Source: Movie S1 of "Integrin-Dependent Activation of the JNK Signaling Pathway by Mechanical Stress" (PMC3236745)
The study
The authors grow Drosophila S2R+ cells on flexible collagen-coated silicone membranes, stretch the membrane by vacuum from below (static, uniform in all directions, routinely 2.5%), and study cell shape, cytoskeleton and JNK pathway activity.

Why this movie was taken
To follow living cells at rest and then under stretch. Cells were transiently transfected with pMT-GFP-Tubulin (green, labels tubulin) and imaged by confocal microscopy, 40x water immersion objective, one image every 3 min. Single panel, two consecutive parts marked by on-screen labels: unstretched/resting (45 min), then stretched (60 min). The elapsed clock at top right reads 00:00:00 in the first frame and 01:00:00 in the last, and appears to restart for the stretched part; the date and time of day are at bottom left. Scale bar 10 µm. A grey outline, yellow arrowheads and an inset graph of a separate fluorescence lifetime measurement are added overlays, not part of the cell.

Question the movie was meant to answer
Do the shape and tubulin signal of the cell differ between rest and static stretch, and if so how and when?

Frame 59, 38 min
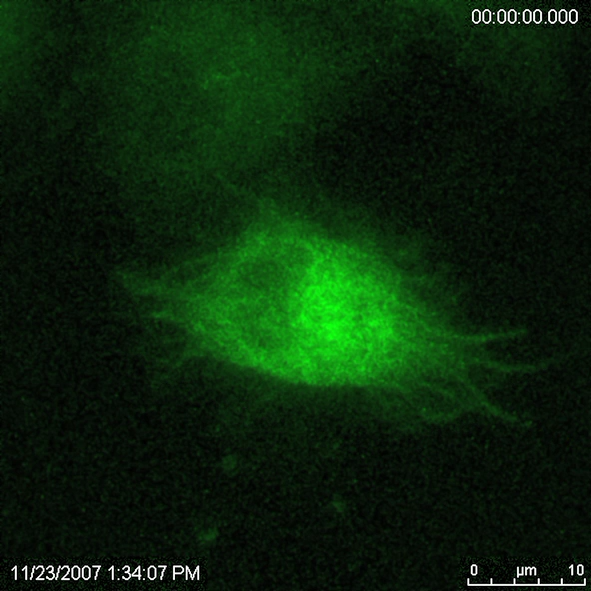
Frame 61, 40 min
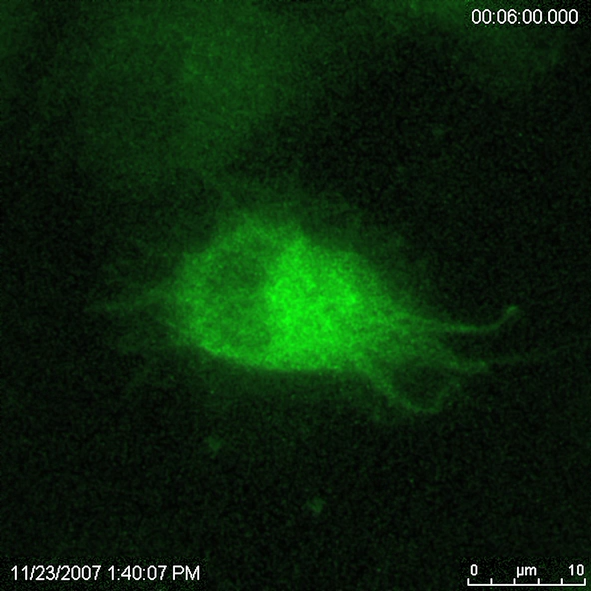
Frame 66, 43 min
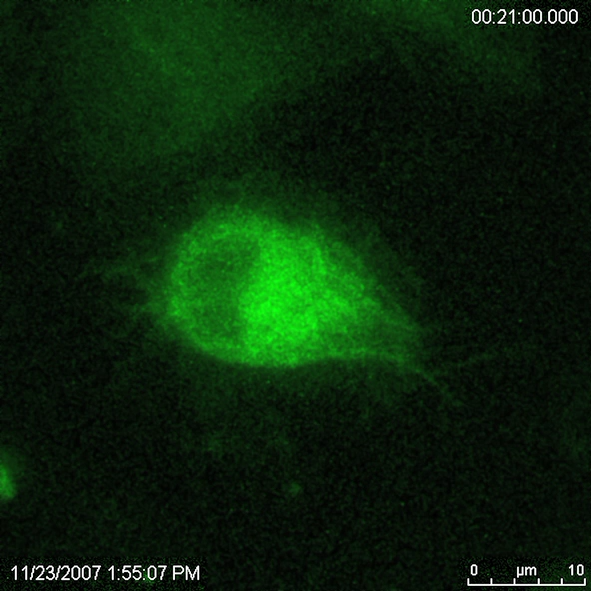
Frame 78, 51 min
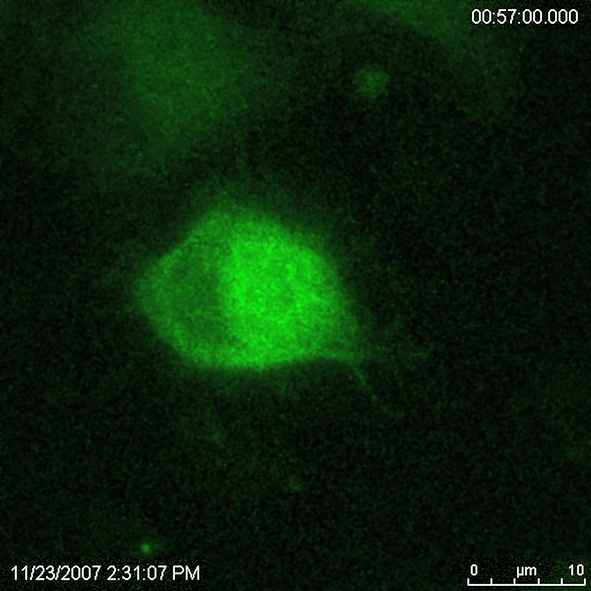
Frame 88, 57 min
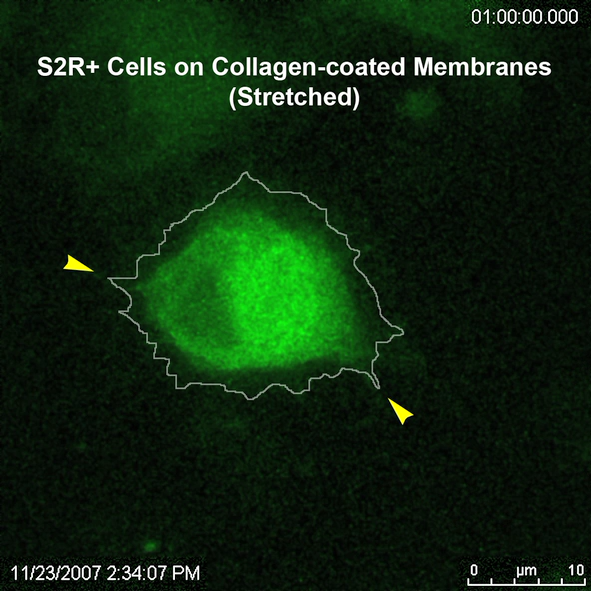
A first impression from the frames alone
A held, uniform stretch is followed by slow, staged withdrawal and rounding instead of enlargement. Frames show: the cell starts five-cornered and about 40 µm long, has a rounder body with thin threads by 21 min, and ends near 26 by 19 µm with two marked corners. The traced area falls about 46%. At rest, lost ends regrew; here they do not recover. Established: passive 2.5% equibiaxial strain would add about 5% area almost at once. Inference: the sign and slowness favour active contraction plus loss of grip. The margin thins first and most tip-to-tip shortening comes after 27 min, which could mean a threshold number of failing grips. One cell with no equally long control leaves light damage, contact and spontaneous rounding open.

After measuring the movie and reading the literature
Stretched fly cell shrinks and rounds up, as reported
One cultured fly cell filmed under a small, even, held stretch pulled in its edges and became rounder over an hour, as the paper itself reports, although the area filled by its tubulin signal was already shrinking before the stretch.

This rests on one cell in one movie, with no unstretched cell filmed as long, and suction itself falls in an unfilmed gap of about 8 minutes. Cause cannot be settled from the file.

What is seen is clear. The authors' outlines enclose 46% less area after 60 min of stretch than at its first image, and the longest span drops from 40 to 26 um. My segmentation agrees in direction: 31% less area and 28% less length, and the collapse is visible by eye.

Several measurements go against a simple 'stretch starts it' reading. The area filled by tubulin signal was already falling at rest, at a rate not distinguishable from that under stretch; for the brighter zones the fall was faster at rest; the bright body was already becoming less elongated. A freely placed bend in cell length falls at 39 min, shortly before suction. Part of the resting decline is dimming: after equalising total intensity the stretched rate is about twice the resting one. In favour of stretch, the outline lost only 4% at rest, and length, which simulated dimming hardly alters, shortens 0.35% per min faster under stretch (interval 0.20 to 0.50).

The proposed late threshold is not supported. By 27 min about 60% of the outer area loss and half to two thirds of the shortening are complete. The bright body does shrink and round mainly afterwards, so the order 'margin first, body later' holds in this cell.

The finding is the paper's own. It cites this movie for rounding and collapse towards the nucleus over about 60 min, and states that resting cells did not round in up to 4 h, without plotting that control. In 50-100 fixed cells area falls 40% (p<0.0001), while circularity, aspect ratio and roundness do not change significantly; area loss is therefore firmer than rounding. Area does not change significantly on concanavalin A or after integrin or talin depletion, which suggests that ordinary adhesions matter. Contraction and loss of grip remain untested: nothing labels myosin or adhesions, and force is not measured.

The nearest other paper opened, Hsu 2010, shows human cells retracting to about 80% of area within 5 min of fast cyclic even stretch. Left as new are only the order of events in one cell and its decline before stretch, the latter a caution about the movie.

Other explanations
1. Retraction already under way from light dose, serum starvation or chance, merely continuing. For: points (a)-(d) in the observation. Against: outline -4% and length nearly flat at rest; authors' 4 h resting statement. About 20% as the main cause in this cell; likely a contributor.
2. Dimming or a focal shift hiding the thin margin. For: total signal -18% at rest, -14% across the gap, neighbour dimmer after the gap. Against: simulated dimming and blur leave length almost unchanged; collapse visible by eye. About 5% as the main cause.
3. Threshold number of failing grips (a form of the main explanation): about 5%. For: bright body shrinks and rounds late. Against: 59-67% of outer area and length loss is done by 27 min; no adhesion label.
4. Debris or neighbour contact: below 3%. Debris passes in both phases and touches the cell around 27-42 min, after withdrawal had begun.

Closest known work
PMC3236745 (source, opened): the same finding and the same movie, with population numbers.
PMC2930005, Hsu 2010 (opened passages), nearest other paper: U2OS cells under 10% cyclic equibiaxial stretch at 1 Hz retract to about 80% of area in 5 min and hold for 60 min; no change at 0.01 Hz. Same: even stretch gives retraction. Differs: cyclic, larger, human cells, faster, partial.
PMC8292395 (opened passages): NRK cells retract when cyclic uniaxial stretch is released; cites static uniaxial stretch as causing spreading.
PMC4099004 (opened passages): same laboratory's later kinase study under static stretch; passages seen give sensor lifetimes, not shape kinetics.
PMC2917357 (opened passages): transient stretch; no passage on spread-area loss found.
PMC7378641 (not opened; erratum opening only): tonic stretch and adhesion disassembly.
Left as new: only the time order within 1 cell and the pre-stretch decline.

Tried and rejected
Segmentation without a neighbour mask merged the neighbouring cell at low thresholds; discarded. A late break in length near 27 min: best in-stretch break is 24 min with the steeper slope before it (threshold 20), 45 min at threshold 14 where shrinkage stops. A bend at suction against a bend anywhere: length prefers 39 min, before suction. Area slope change at suction: absent at threshold 20 and reversed at 40 and 80. Dimming and blur simulated as artefacts. Literature searches for rounding under static even stretch found nothing closer than the source and PMC2930005.

